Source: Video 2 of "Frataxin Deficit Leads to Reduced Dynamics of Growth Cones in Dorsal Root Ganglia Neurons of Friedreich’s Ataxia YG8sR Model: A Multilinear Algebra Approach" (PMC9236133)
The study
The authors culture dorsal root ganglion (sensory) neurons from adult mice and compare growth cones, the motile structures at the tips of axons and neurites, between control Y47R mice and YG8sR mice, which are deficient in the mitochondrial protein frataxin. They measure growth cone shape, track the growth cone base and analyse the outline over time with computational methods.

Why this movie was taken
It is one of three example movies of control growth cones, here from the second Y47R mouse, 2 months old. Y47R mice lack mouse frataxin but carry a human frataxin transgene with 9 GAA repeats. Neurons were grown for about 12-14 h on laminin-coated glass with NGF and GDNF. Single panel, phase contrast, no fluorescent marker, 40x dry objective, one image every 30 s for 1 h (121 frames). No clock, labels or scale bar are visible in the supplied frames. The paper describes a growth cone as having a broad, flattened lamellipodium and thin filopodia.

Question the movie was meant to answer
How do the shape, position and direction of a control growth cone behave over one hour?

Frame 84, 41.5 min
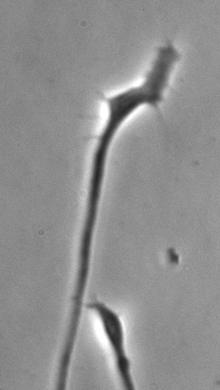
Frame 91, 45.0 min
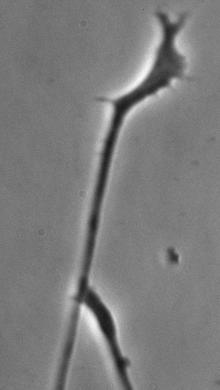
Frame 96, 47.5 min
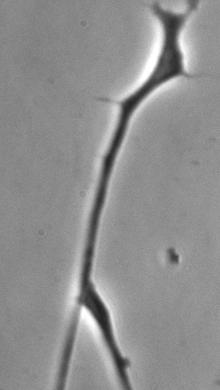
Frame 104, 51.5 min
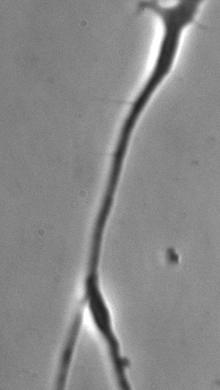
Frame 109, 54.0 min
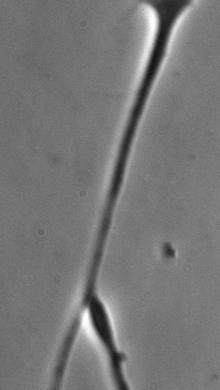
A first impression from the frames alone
A short spike crosses or leaves the shaft at one fixed substrate position for about 16 min, before, during and after the neighbour's second contact. Seen: at 41.5 min, with a visible gap or at most a thin tether to the neighbour's tip, a short spike is already on the far side of the shaft. A spike or faint thread is then seen at almost the same height at 42.5, 44.5, 45, 46, 47.5, 49.5, 51, 55.5, 56.5 and 58 min, once the small field shift is allowed for. Meanwhile the neighbour's front climbs past this height and slides back. The notes mostly treated the spike as the neighbour's filopodium probing across. Inference: a spike that ignores the sliding contact fits better with a substrate-anchored shaft filopodium, retraction fibre or residue from the first contact. The neighbour may re-engage at this pre-marked spot. If so, the anchor, not the neighbour, may carry part of the small later bend.

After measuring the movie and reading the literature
Abandoned growth cone branch leaves a lasting thread
In one nerve fibre, the spike on the far side is most likely a thin strand left when that fibre's own side branch shrank back about twelve minutes before a neighbouring fibre touched it, and it is seen at nearly the same place before, during and after the contact.

What cannot be settled first: phase contrast cannot say who owns a spike, what it is made of, or whether its end is attached, and the neighbour contact is a single event. The test of mechanical anchoring came out against the reader.

The first reader saw a short spike on the far side of the main neurite at one height from 41.5 to 58 min, indifferent to the neighbour sliding on the near side. That holds, with limits. After registering to debris that moves with the stage, a line at rows 297-298 is the strongest feature on that side over frames 39-90. It is detected in 19 of 19 frames before contact, 29 of 33 in frames 58-90 and 4 of 5 in frames 113-117, against under 1% in control rows and 1 of 19 on the opposite side before contact. It follows the stage jump. The neighbour junction slides about 20 px through this height, and the faint line is then again at 298. Against it: only a stub beside the shaft is measurable in frames 84-90 (outer band 0 of 7), the line is obscured or at noise in 97-112, and its root drifted about 8 rows in frames 34-48. One continuous object is therefore inferred.

The thread is older than reported. At 15-16.5 min the growth cone withdraws its left branch and an oblique thread remains from the old branch point, about 12 min before contact, so residue of that contact is excluded as the origin. In 4 of 4 branch losses examined, in two control neurites, a thread was left (two by eye). Video 1 has a spike at a fixed row in 62 of 63 frames without a branch collapse. Retraction fibre or residual filopodium is the best reading, about 0.8.

Two corrections follow. In frames 91-96 a much darker, shape-changing spike is superimposed, probably the neighbour crossing. And the shaft is almost straight at the thread in most sampled frames 45-92 and later deviates toward the neighbour, away from the thread. Whether the neighbour prefers this site cannot be judged from one pair.

The source paper's five figures and the supplements consulted do not describe it. Its Figure 1 legend says small axonal structures are not observed in controls; 3 of 3 control movies show shaft spikes, possibly another class. The nearest opened paper reports lateral shaft protrusions (PMC5478281); split branches are known to collapse (PMC8714070). What remains is one well-followed case of an ordinary leftover, useful for not assigning the spike to the neighbour.

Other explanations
1. Residue of the neighbour's first contact: excluded as origin, 19/19 frames positive before contact. ~0.02.
2. Neighbour filopodia throughout: rejected for the faint thread by the same count and by its return to 298 after the junction slid ~20 px; favoured for frames 91-96 and 118-121. A probable neighbour filopodium in frames 64-72 sits at a different, moving row (268-287), so the kymograph separates the two. ~0.05.
3. Optical dirt or display artefact: excluded by the stage jump. <0.02.
4. Independent shaft filopodium, or a new one re-forming at the same row after the obscured frames: not excluded, since the root drifts early, contrast is low in 81-90 and the line is at noise in 106-112. ~0.12.
5. The anchor carries part of the bend: test came out against it. Deviation from the chord at row 298 is within ~1.2 px in most sampled frames 45-92 (exception +1.6 at frame 66), then mostly +4 to +5 px toward the neighbour in frames 95-110 (+1.3 at frame 99); the track is less certain there. -4.9 px toward the thread at frame 38 is the old branch point itself, before contact. ~0.1.
6. Neighbour re-engages at a pre-marked spot: contacts near row 298-305, but its reach makes that height likely; one pair, no chance test possible. ~0.1.

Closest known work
Nearest opened: PMC5478281 (passages): olfactory axon shaft zippering; thin lateral protrusions are often seen along shafts and can attach to nearby axons and pull. Same: side protrusions, shaft contacts. Differs: not traced to a collapsed branch. 
PMC8714070 (passages): hippocampal branches from growth cone splitting have a high risk of collapse. Same: a split branch collapses. Differs: no residue found in the passages read.
PMC3012734 (passages): unaligned shaft filopodia cycle in 5-10 min. Differs: this thread holds its row for tens of minutes.
PMC8899016 and PMC4167701: listing only.
Left as new: only the documented case, one thread followed from branch collapse through a neighbour's sliding contact. Retraction fibres are textbook knowledge; searches 27, 28, 34, 35 cover titles and abstracts only.

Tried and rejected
First shaft track jumped to the neighbour after frame 86; replaced by a minimum-cost path. Right-side control after contact is unusable because the neighbour occupies it. Mechanical anchoring of the bend: not supported. Full-length persistence: outer band 0/7 in frames 84-90. Video 3 registration fails near frame 106 (correlation 0.27), so late rows carry several px error, and its thread is at noise from about frame 99. In Video 1 the template matched with zero shift in all frames printed, so no drift correction was needed there. All distances in px.

